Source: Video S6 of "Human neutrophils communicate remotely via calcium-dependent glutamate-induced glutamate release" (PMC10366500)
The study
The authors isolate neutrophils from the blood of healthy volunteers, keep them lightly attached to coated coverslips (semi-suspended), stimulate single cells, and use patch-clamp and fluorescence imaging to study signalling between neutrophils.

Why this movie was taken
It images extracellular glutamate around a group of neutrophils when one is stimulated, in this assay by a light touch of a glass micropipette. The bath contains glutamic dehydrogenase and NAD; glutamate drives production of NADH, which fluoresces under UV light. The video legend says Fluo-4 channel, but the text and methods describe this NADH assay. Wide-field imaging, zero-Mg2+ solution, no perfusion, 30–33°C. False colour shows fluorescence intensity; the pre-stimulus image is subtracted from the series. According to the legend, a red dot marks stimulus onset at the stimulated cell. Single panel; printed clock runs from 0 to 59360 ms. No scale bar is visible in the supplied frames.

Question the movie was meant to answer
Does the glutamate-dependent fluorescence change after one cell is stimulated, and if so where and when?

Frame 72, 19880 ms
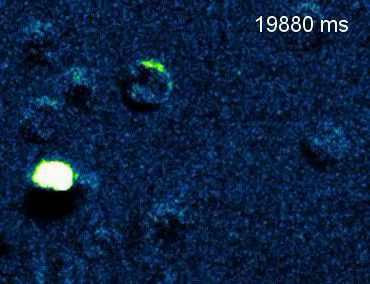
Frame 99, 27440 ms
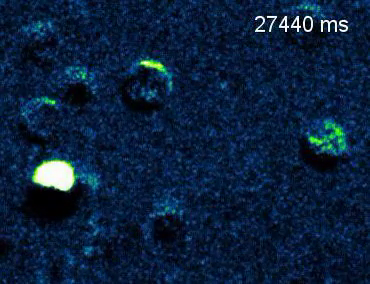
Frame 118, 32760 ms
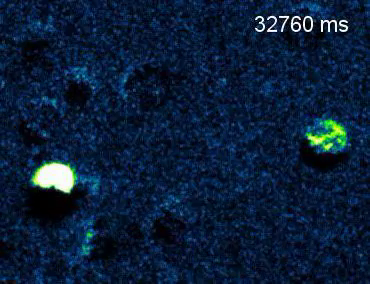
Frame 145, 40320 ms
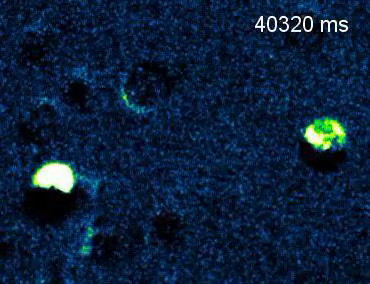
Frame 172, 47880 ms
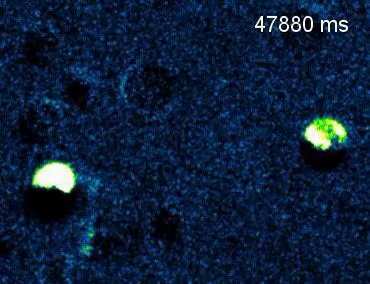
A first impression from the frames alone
Late two-jump brightening of the farthest cell, with a climb between the jumps and a sustained plateau. Seen: the cell is weak for over 20 s after contact. It jumps at about 25.2-26.3 s, climbs to about 32 s, jumps again at about 34.2-35.6 s and then holds to the end. In the second rise the bright area fills in while the opposite dark crescent hardly grows. Nearer cells show no comparable body-wide rise and no halo crosses the medium. Established: small molecules need only seconds to cross such a gap, so simple diffusion from the touched cell predicts an earlier response and nearer cells responding first. Inference: a slow, selective relay, spontaneous activation with intracellular NAD(P)H or calcium, or stepwise rolling or adhesion that exposes brighter contents.

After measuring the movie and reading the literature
A late-glowing distant neutrophil is probably mostly moving
One distant white blood cell seems to light up in steps more than 20 seconds after another cell is touched, but the pattern fits a cell shifting against a subtracted earlier picture, and this movie cannot show whether its light output also rose.

The deciding tests cannot be run: there is no raw unsubtracted stack, no transmitted light and no untouched field. What follows concerns one cell in one movie.

Neutrophils held loosely on coated glass can slide, roll and change shape. Each frame here is shown minus one earlier picture, so a fluorescent cell that moves leaves a bright patch where it arrives and a dark one where it left, without making new light.

The event is visible. One of seven measured cells, the farthest, steps up at 25.8 s, climbs, and rises again from 34.4 s. None of five untouched nearer cells does so. Two details need correcting. The signal keeps growing to the end. And the dark crescent does grow in area at both steps; its depth is hidden by the display floor.

The geometry moves too. The bright/dark boundary shifts seven rows, and 122 pixels turn from bright to dark, against none in background. A still cell that only brightens cannot do that, although a fading neighbour also shows such flips. A free-template model in which an unchanging cell shifts about 7 px fits with error 0.032; a brightening cell with one fixed offset gives 0.052-0.057. Four of five untouched neighbours show two-lobed shift patterns at 17.4 s, so movement does occur in this field.

Several measurements go against a movement-only reading. The late steps are bright-heavy, +87/-13 and +209/-18, while the same cell at 17.4 s was nearly balanced; clipped shifts of a bright cell can mimic this. A simpler dome model did not separate movement from brightening and preferred both together, gain 1.87. Gain is not identifiable: fits of similar quality end between 0.96 and 2.7, and synthetic gains were mis-recovered. A movement-only fit also described a synthetic cell that truly brightened. So added brightness is neither shown nor excluded, and I keep about a third for it.

A touch-started relay is less likely. Nearer cells are skipped, direct diffusion would need under a second at an assumed pixel size, and there is one cell. A late two-part cell also appears under the NMDA blocker, but it is dark-heavy, so it is a weak repeat.

The paper uses this video as an example and plots pooled amplitudes. Its Fig. 2H shows slow brightening of other cells without two lobes, which favours real signals there. Late, irregular calcium responses are already in its Figs 2D and S2A. That motion can mimic activity is well known.

Verdict: a real display event, most likely dominated by movement, cause untested.

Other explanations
1. Real delayed fluorescence rise, usually with movement (activation, NAD(P)H, near-surface NADH, rounding). About 32%. For: bright-heavy steps; dome fit gain 1.87; one cell only; fit cannot exclude it. Against: brightening without progressive shift fits worse in the free-template test. Seen: displayed light. Untested: source of the light.

2. Touch-started selective relay. About 7%, inside rival 1. For: the authors argue for glutamate-induced glutamate release, and calcium responses can be tens of seconds late. Against: 0 of 5 nearer cells rises late; at an assumed 0.1-0.2 um/px the gap is 28-56 um and r^2/6D is 0.2-0.75 s, against a lag of about 22 s; 1 late cell is no sample. A relay itself could be slow, so the diffusion figure only speaks against direct spread.

3. Spontaneous activity, inside rival 1. The authors saw spontaneous calcium discharges in a small fraction of cells. No untouched field to test it.

4. Whole-field stage or focus jump at 25.8 or 34.4 s. Under 5% as full cause. For: field-wide change at 17.4 s; cell A and the touched cell re-shift around 31-35 s. Against: B-E barely change at 25.8 and 34.5 s. Focus change of one cell is not excluded.

5. Display rescaling. Under 2%. Background rank steady at 0.096-0.103 at sampled frames.

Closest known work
Nearest: PMC10366500 (source; opened). Same: late, variable responses in untouched neutrophils after one is stimulated. Differs: the multi-peaked late timing is plotted for Fluo-4 calcium; NADH latencies and motion in subtracted movies are not treated in what I read. Left as new: only the caution that one late cell in Video S6 is largely explainable by movement.

PMC9518861 (opened, passages). Same: motion mimics activity and needs an activity-independent channel. Differs: neural two-channel imaging.

PMC12367685 (opened, passages). Same: neutrophil NAD(P)H fluorescence changes on activation, heterogeneously; blurry or moving cells excluded. Differs: chemical or pathogen stimuli, minutes, no touch.

PMC7372224 (opened, passages). Same: calcium alarm signals spread among neutrophils. Differs: contact-dependent, connexin-43/ATP, zebrafish wounds.

PMC7781602 (not opened; abstract opening). Theory of diffusive relays.

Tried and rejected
- Net displayed signal as proof of brightening: rejected, negatives clip at about -0.085.
- Dome-model gain of 1.87 as proof: rejected, gain unidentifiable.
- Free-template gain near 1.0 as proof of no brightening: rejected; other starts gave 1.26-2.7.
- Gain with no shift as the only brightening rival: unfair, so gain with a fixed offset was added; it fits worse (0.052-0.057 against 0.032).
- Bright-to-dark flips as stand-alone proof of movement: rejected, fading cell B shows them too.
- Field jump as the cause of the 25.8 s step: other cells change little.
- CPP cell as a clean repeat: weakened, it is dark-heavy.
- Automatic blob count of two-lobed cells: unusable, it merged neighbours and counted pieces of background.
- Distance-ordered onset in mmc4: none detected in 18 cells (rho 0.28, p 0.26); an automatic onset and a small sample, so not proof of absence.
- Searches found no report of this event beyond the source paper.

